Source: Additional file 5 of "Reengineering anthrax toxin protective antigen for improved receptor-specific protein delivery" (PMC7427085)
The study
The authors engineer protective antigen (PA), the pore-forming part of anthrax toxin that carries protein payloads into cells, so that it binds a chosen surface receptor. They compare PA designs on cultured human cells for viability and payload delivery.

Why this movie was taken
It shows one design in a time-lapse comparison. Flp-In 293-EpCAM-BirA cells, which stably overexpress the receptor EpCAM, are incubated with PAwt-sANTXR-Ac2: wild-type PA fused to the PA-binding domain of its natural receptor CMG2 and to Ac2, a designed binding protein for EpCAM. Red is propidium iodide, which stains permeable or dead cells. Green is LFN-eGFP, a fluorescent protein fused to the PA-binding part of lethal factor; no toxic payload is included. PA, LFN-eGFP and dye were added right before imaging (PA is given as 50 nM in the methods, 100 nM in the results). Single panel, 10x objective, 37 °C; the fluorescence appears overlaid on a transmitted-light image. Printed clock runs from 0:00:00 to 18:03:43 over 85 frames, about 13 min apart on average. Scale bar 200 µm.

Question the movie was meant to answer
How do the cells, the red dye staining and the green signal behave over about 18 h with this PA design?

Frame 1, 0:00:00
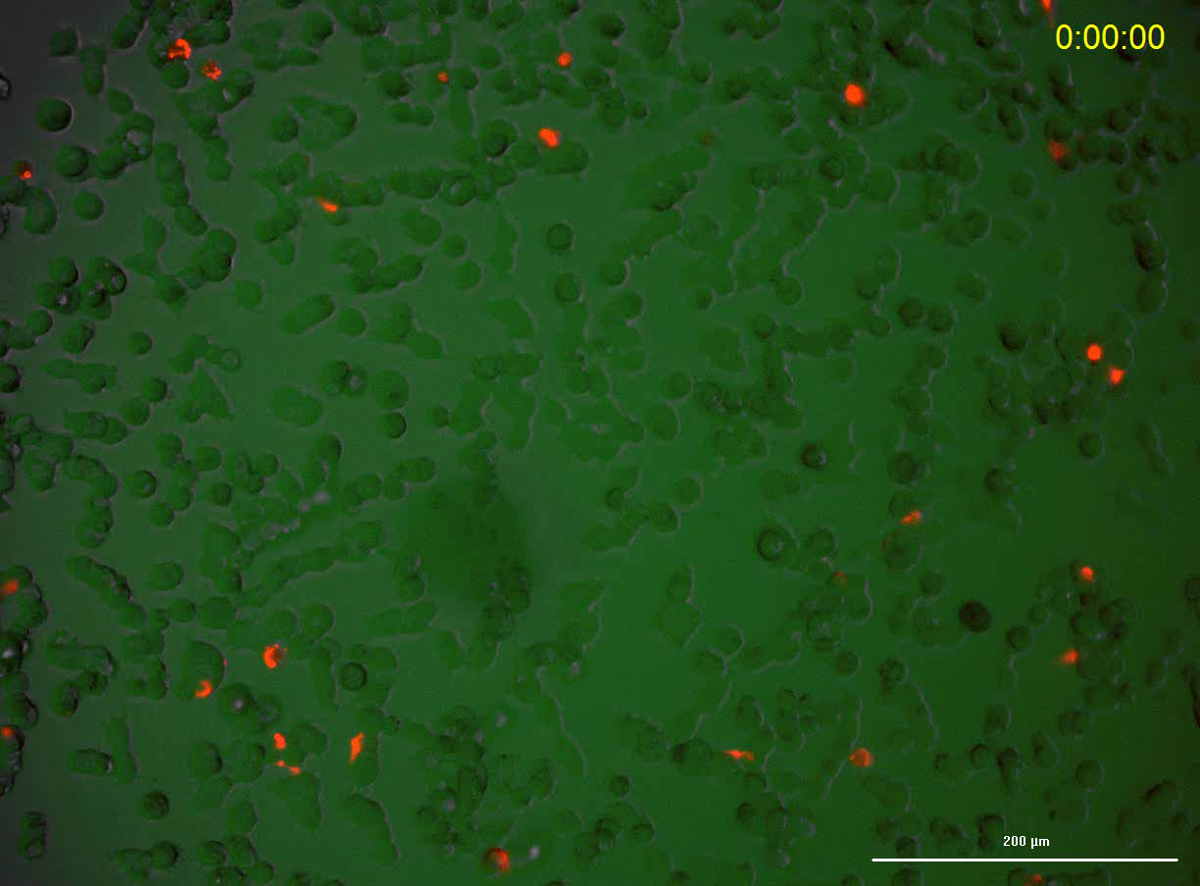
The system is a layer of human 293 cells whose overexpressed surface receptor, EpCAM, is being used as an entry point for a rebuilt anthrax toxin. Ac2 should tether PA to EpCAM. In later work with this design, the fused CMG2 domain is described as stabilizing the prepore, which prevents cell lysis (PMC10192448); it probably also occupies PA's own receptor-binding site. From other work, furin-like proteases cleave bound PA, the remaining fragments assemble into a ring-shaped prepore that binds LFN, and the complex is endocytosed. Acid in the endosome then converts the prepore to a pore, through which an unfolded payload can pass into the cytosol. eGFP is reported to be too stable to unfold and pass, so LFN-eGFP stays in endosomes (PMC8401532). It also carries no toxic enzyme, so the experiment asks whether PA binding and pore formation alone harm cells, and where the payload collects.

At the start, LFN-eGFP appears mostly free in the medium: the bath glows diffusely and cells stand out as similar or darker silhouettes, without obvious bright rims or puncta. Most cells are rounded or short and elongated, in loose clusters and chains, and exclude propidium iodide. About two dozen of several hundred contain it, in compact or fragmented bodies consistent with nucleic acid in cells already permeable. Since reagents were only just added, these are probably deaths from plating or handling, a baseline for later frames.

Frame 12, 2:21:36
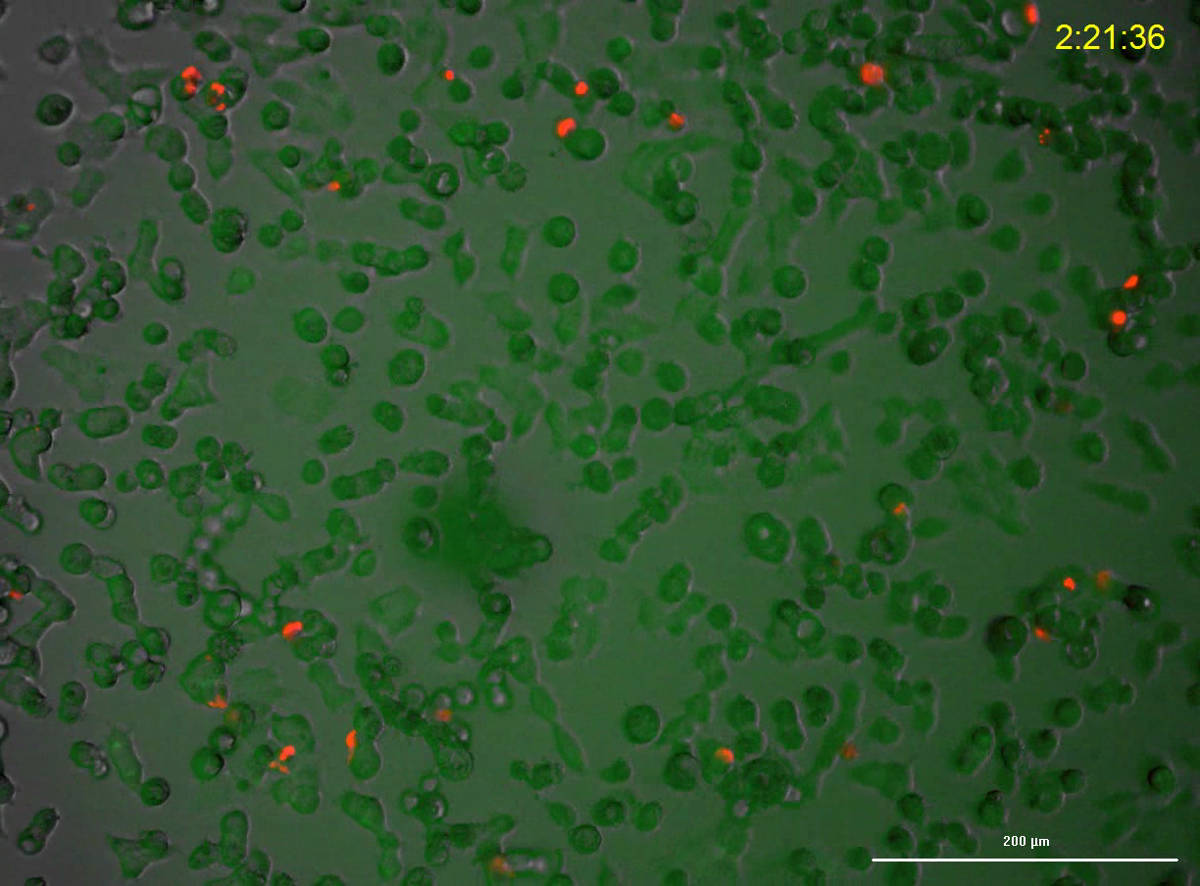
The cells are probably loading LFN-eGFP while their membranes stay largely intact. Cell bodies now stand out as brighter than the medium, instead of as silhouettes in it. The medium itself loses about a quarter of its glow in the first 25 minutes and then almost levels off. The transmitted-light image brightens over the same minutes, so the early drop is probably mostly optical settling or mixing and does not measure capture by PA. Rims or puncta are still not clearly resolved, so surface binding, endosomes and cytosol cannot be told apart.

Propidium iodide stays near its baseline of about two dozen cells: a few new ones appear, while some early ones blur or fade. PA binding has therefore not caused widespread permeabilization by 2 h 20 min. Flat, polygonal cells become visible beside the many rounded ones. Some may still be spreading, but several are already outlined by about 25 minutes, once the medium glow stops masking them. Several rounded cells develop pale, vacuole-like centres, possibly swollen endocytic compartments or early stress, without taking up the dye.

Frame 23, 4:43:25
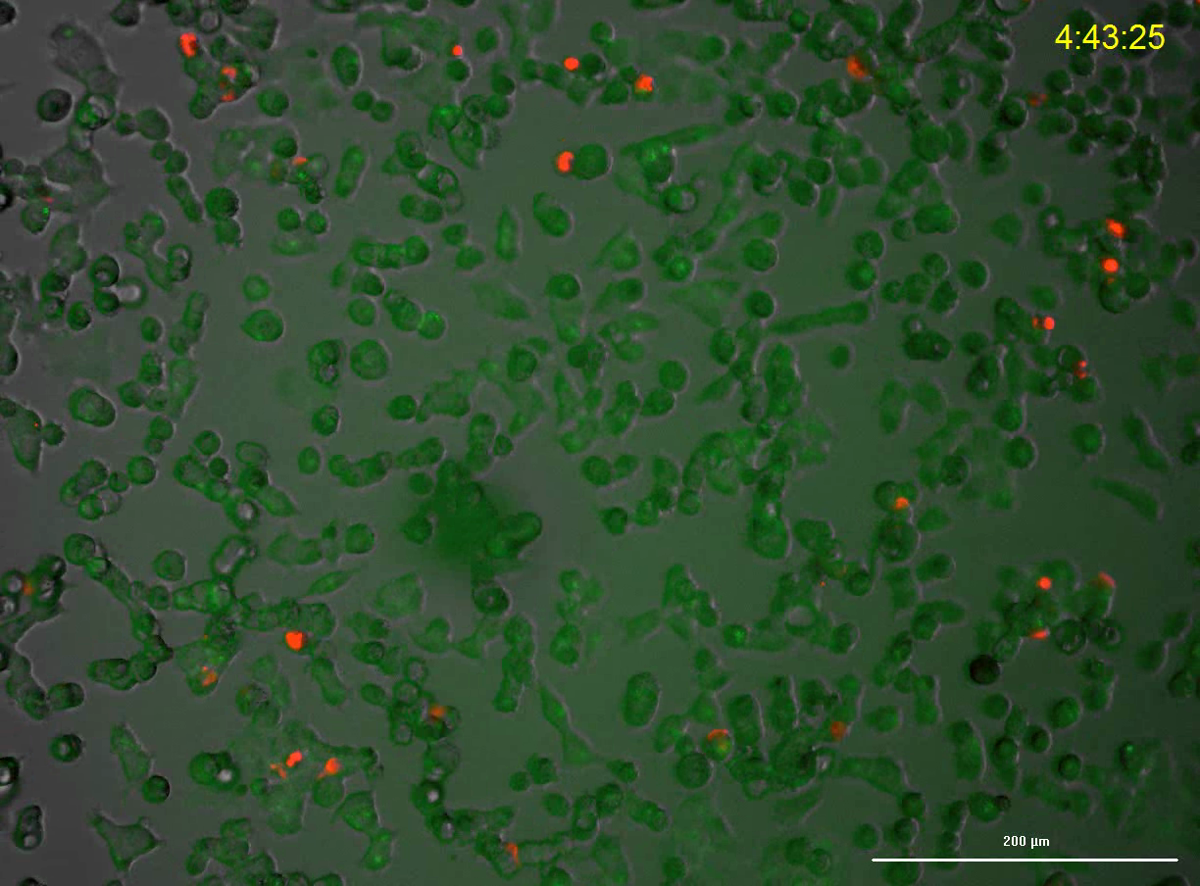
The cells are probably still taking up LFN-eGFP and have begun concentrating it inside. Glow from the medium keeps falling gradually, while several cell bodies now hold small patches brighter than the rest of the cell, which were not evident at 2 h 20 min. Endosomes or lysosomes filled with PA-bound payload would look like this, but at 10x the patches could also be surface clusters or thicker parts of rounded cells. They do not show that payload has reached the cytosol.

Membranes still mostly hold. Propidium iodide remains in about two dozen cells. One cell in a cluster turns positive abruptly between 3:26 and 3:51 and stays so, as expected for an isolated loss of membrane integrity, whether from PA or background death.

Many cells remain flattened or elongated and keep shifting position, so they are adherent and active. One pale-centred cell loses its pale centre while another keeps its own, both without dye, so this feature does not predict imminent lysis.

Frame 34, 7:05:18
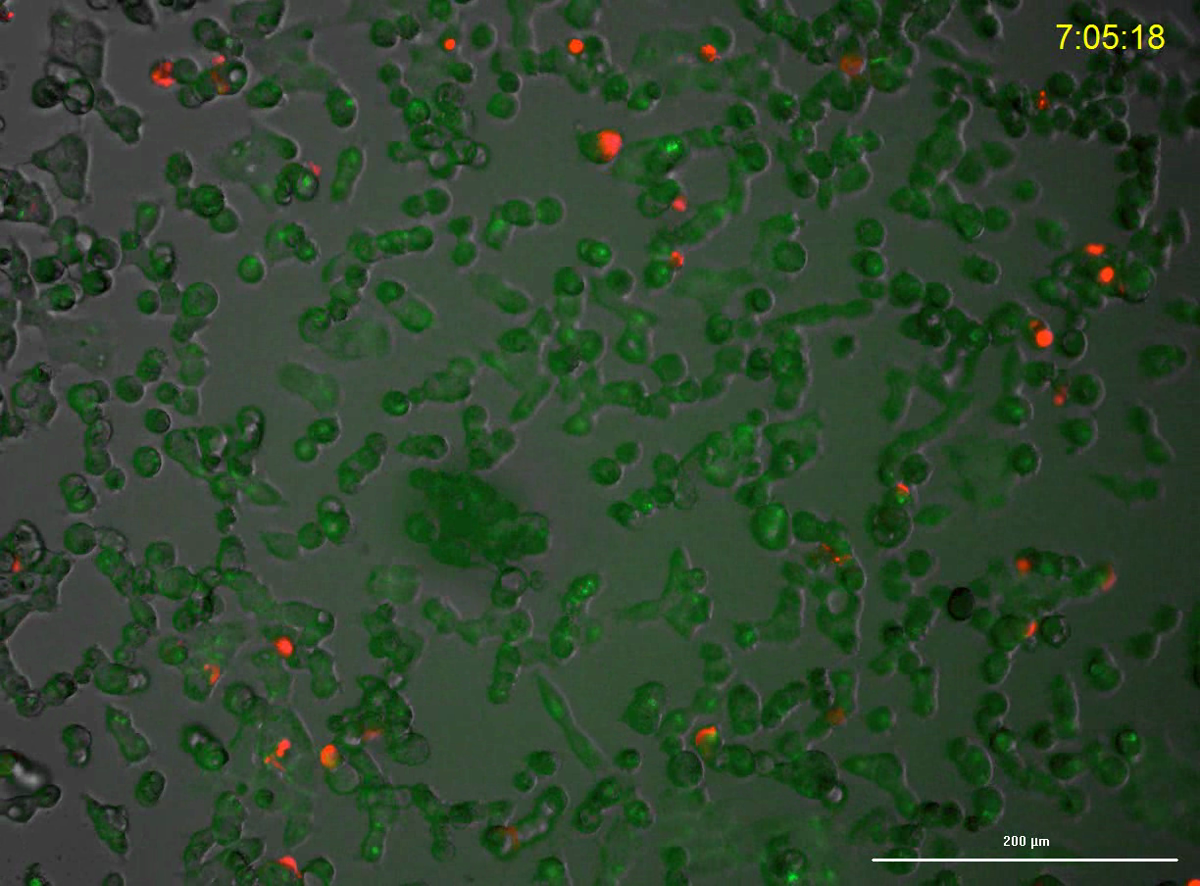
The cells probably keep accumulating LFN-eGFP in internal compartments. Glow from the medium fades further, while bright patches within cells become sharper and more common, and one flattened group grows visibly granular. Patches in thin, spread cells are hard to blame on cell thickness, which strengthens the case for endosomes or lysosomes, though surface clusters remain possible. Release into the cytosol would probably look diffuse and dim, so these patches do not report it.

Death proceeds cell by cell: new propidium iodide signals appear at different times and places and persist, including two small bodies against upper-centre cells, one by about 5:20 and one by 6:40. The total creeps from about two dozen to about thirty, a slow rise and not a wave. One loosely stained cell now shows several small dye-positive fragments, suggesting a nucleus breaking up as in late apoptosis. Nothing here separates PA damage from background turnover.

Most cells still exclude the dye, and spread or elongated ones keep changing shape. The central multicellular clump now has clear outlines and no obvious dye, so it is probably a viable aggregate that has settled or come into focus.

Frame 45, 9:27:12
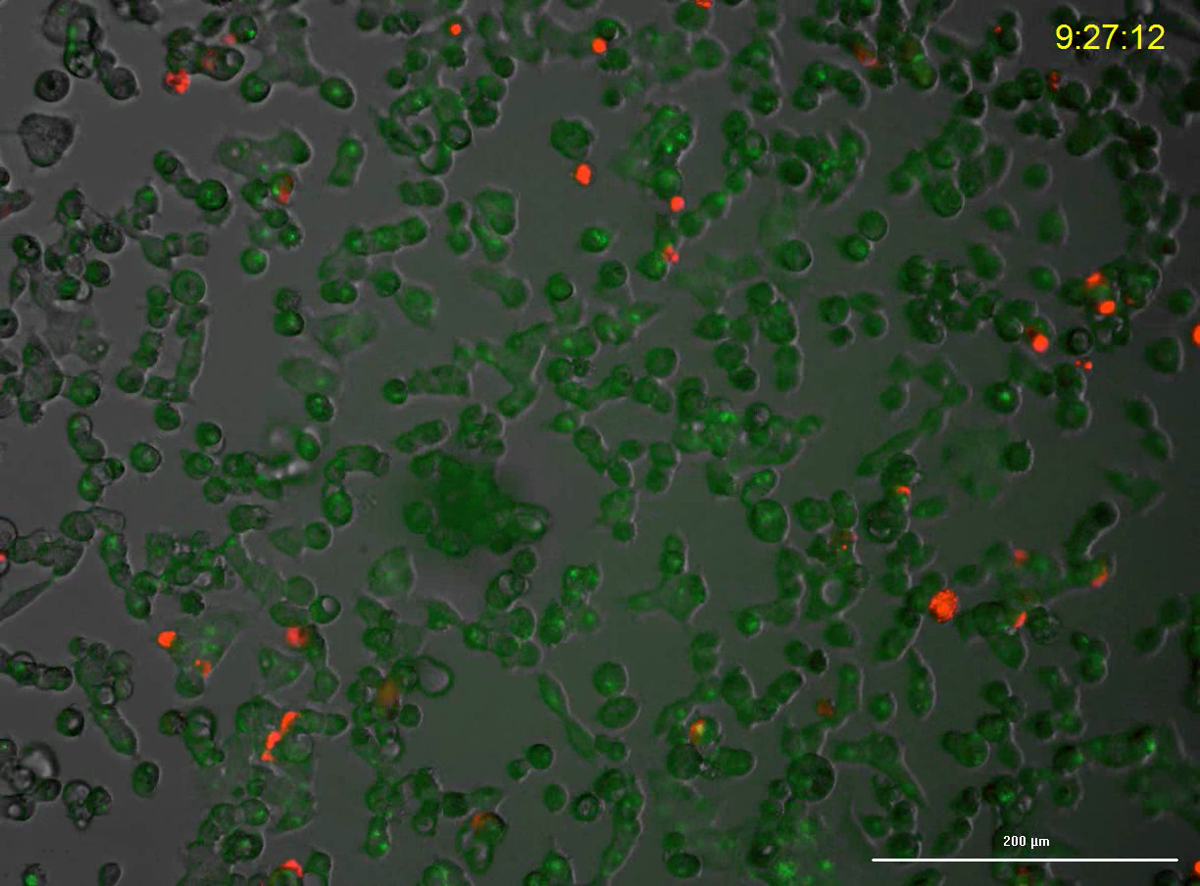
Cell death is still happening one cell at a time, with the layer as a whole intact. The clearest case is a dark, rounded cell that excluded propidium iodide until 8:48, then by 9:01 stained across its whole body and stayed mottled and positive. Stain that broad suggests that dye reached RNA or scattered nuclear fragments after the membrane failed. This cell had been dark, with almost no LFN-eGFP, for hours, so heavy payload loading did not visibly precede its death; it may already have been dying, and low payload does not exclude PA on its surface. Dye-positive bodies now number slightly above thirty, about a third more than at the start, so deaths are slowly accumulating even as some older remnants shrink, drift or merge.

The living cells keep bright LFN-eGFP patches as the medium glow fades by about a third more, consistent with retention in endosomes or lysosomes. Adhesion is also being remodelled: one long, thin strand shortens and resolves into rounded cells that exclude dye. Retraction, movement or division could each explain this, so it is not evidence of toxicity by itself.

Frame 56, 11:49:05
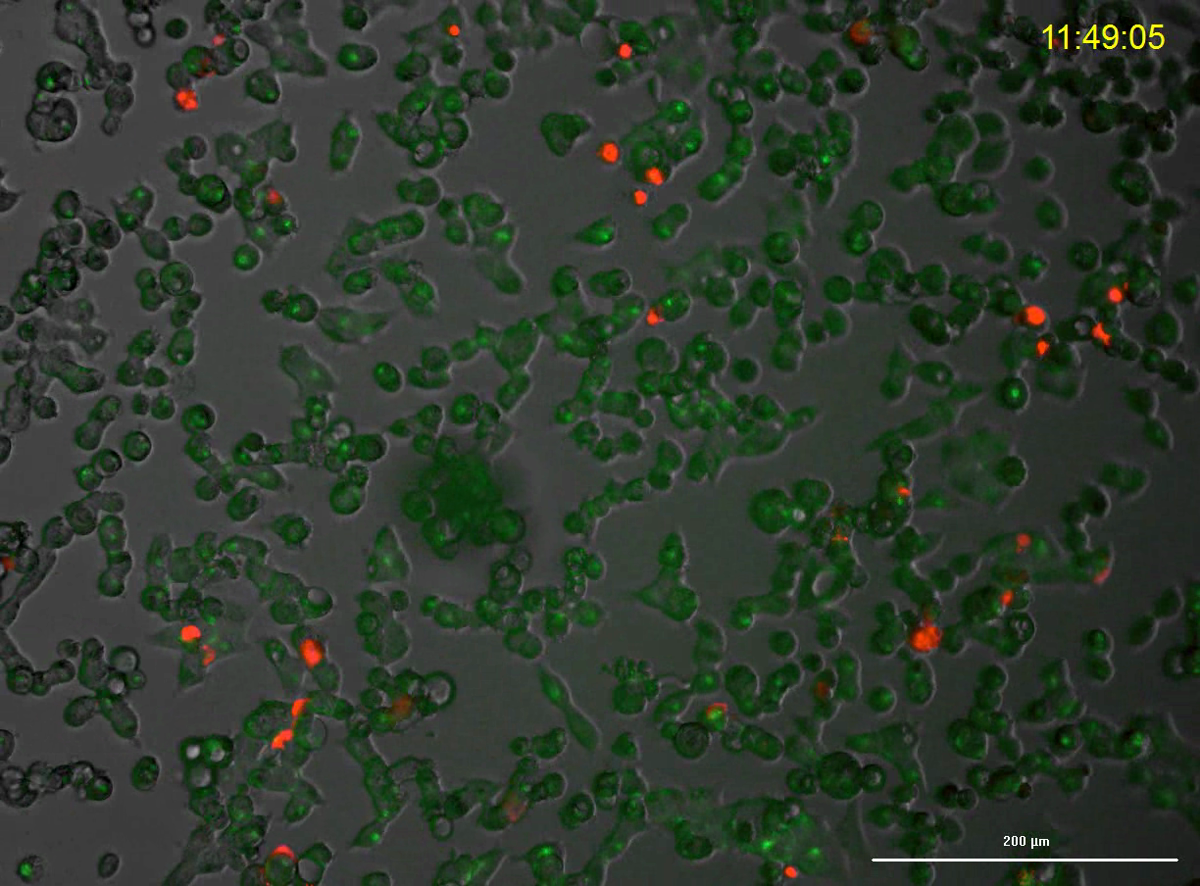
The layer is holding a near-steady state: living cells keep their captured LFN-eGFP, and membrane failure remains sporadic almost 12 h in. Propidium iodide marks roughly thirty bodies, with no further clear rise. In the upper cluster, a small, granular, unstained remnant begins to stain at about 10:19 and is bright by 11:10, as expected of a cell that shrank first and lost membrane integrity afterwards. The mottled cell that failed near 9:00 stays positive, so its permeabilization was lasting. If PA pores were opening the plasma membrane widely, dye entry should have spread by now; it has not.

Dead material is also being moved. A scatter of small dye-positive fragments shifts beside a spread, dye-excluding cell and gathers into one compact body. That neighbour may be dragging or engulfing apoptotic debris, but clumping by passive contact is equally possible.

The medium dims further while bright LFN-eGFP patches persist, some in one rounded cell throughout, which favours retention in endosomes or lysosomes. Several cells carry pale vacuole-like spaces yet exclude the dye, further evidence that these do not mean imminent lysis.

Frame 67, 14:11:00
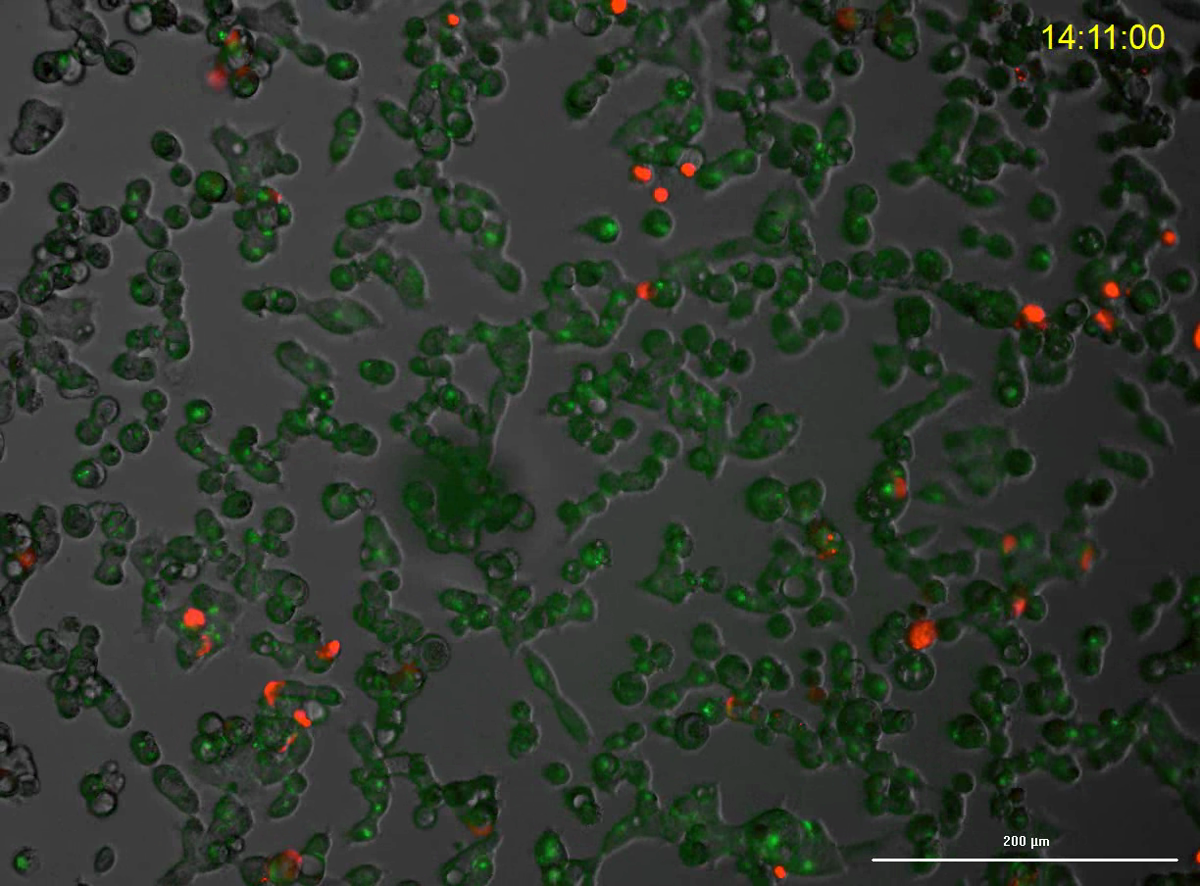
The layer stays viable and motile, and its living cells are still concentrating LFN-eGFP while handling the dead ones. Glow from the medium drops below what the display can show by about 13 h. In one flat, dye-excluding cell at lower left, LFN-eGFP puncta become sharper and more numerous, as expected of endosomes or lysosomes. They lie around a propidium iodide-positive body that stays with this cell throughout. The cell may have engulfed a corpse, though one resting on top would look the same.

Nearby dye-positive remnants bend, rotate and shift against moving neighbours. They are probably pushed or pulled passively, since dead cells cannot crawl.

New staining remains sparse: one compact body appears near the right margin by about 12:28 and persists. A second, at the very edge, moves back into view, having been there hours earlier, so it is not a fresh death. Two pale-centred cells lose their large vacuole-like spaces by about 12:53 without taking up dye, so such swelling can be reversible. A thin cell process now links the central clump to cells above it, showing active adhesion. PA damage still cannot be separated from background death.

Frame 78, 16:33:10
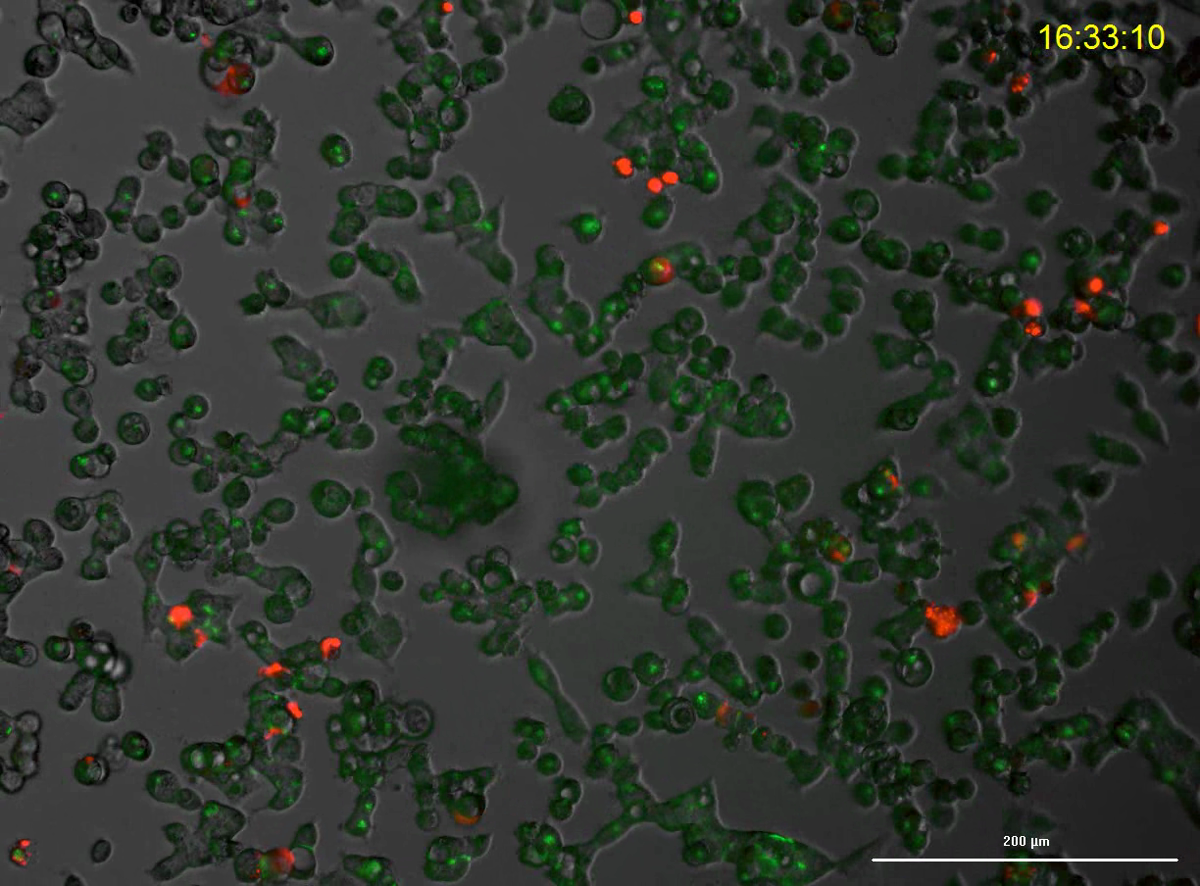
Living cells keep remodelling their contacts and holding concentrated LFN-eGFP, while membranes fail in only a few more cells. The process below the upper group proves to be a slender, spindle-shaped cell: it loses contact with the flat cell above just after 15:41 but keeps a thin foot toward the central clump. That flat cell then starts to draw back from its other neighbour. A large flat cell near the bottom stays stretched out with bright LFN-eGFP spots and no obvious dye of its own, so general adhesion loss is unlikely.

Dead material accounts for several apparent changes. Propidium iodide fragments reappear in the right-hand cluster by 14:37, where a shifting scatter had earlier slipped from view. Other fragments join the large mottled corpse, which ends as an irregular mass. At upper left, an out-of-focus corpse repeatedly passes over or under a rounded, LFN-eGFP-bearing cell: the cell looks stained, clears at 15:15, and looks stained again. A truly permeable cell should not clear, so this is overlap. At upper centre, an existing dye-positive body again overlaps a bright rounded cell from 15:28, as it did near 13:00; attachment or engulfment fits better than lysis.

One case does look like membrane failure in a payload-bearing cell: a shrunken, granular body at lower left, bright with LFN-eGFP for hours, stains between about 16:07 and 16:33. It was probably already dying, so it does not link payload to death.

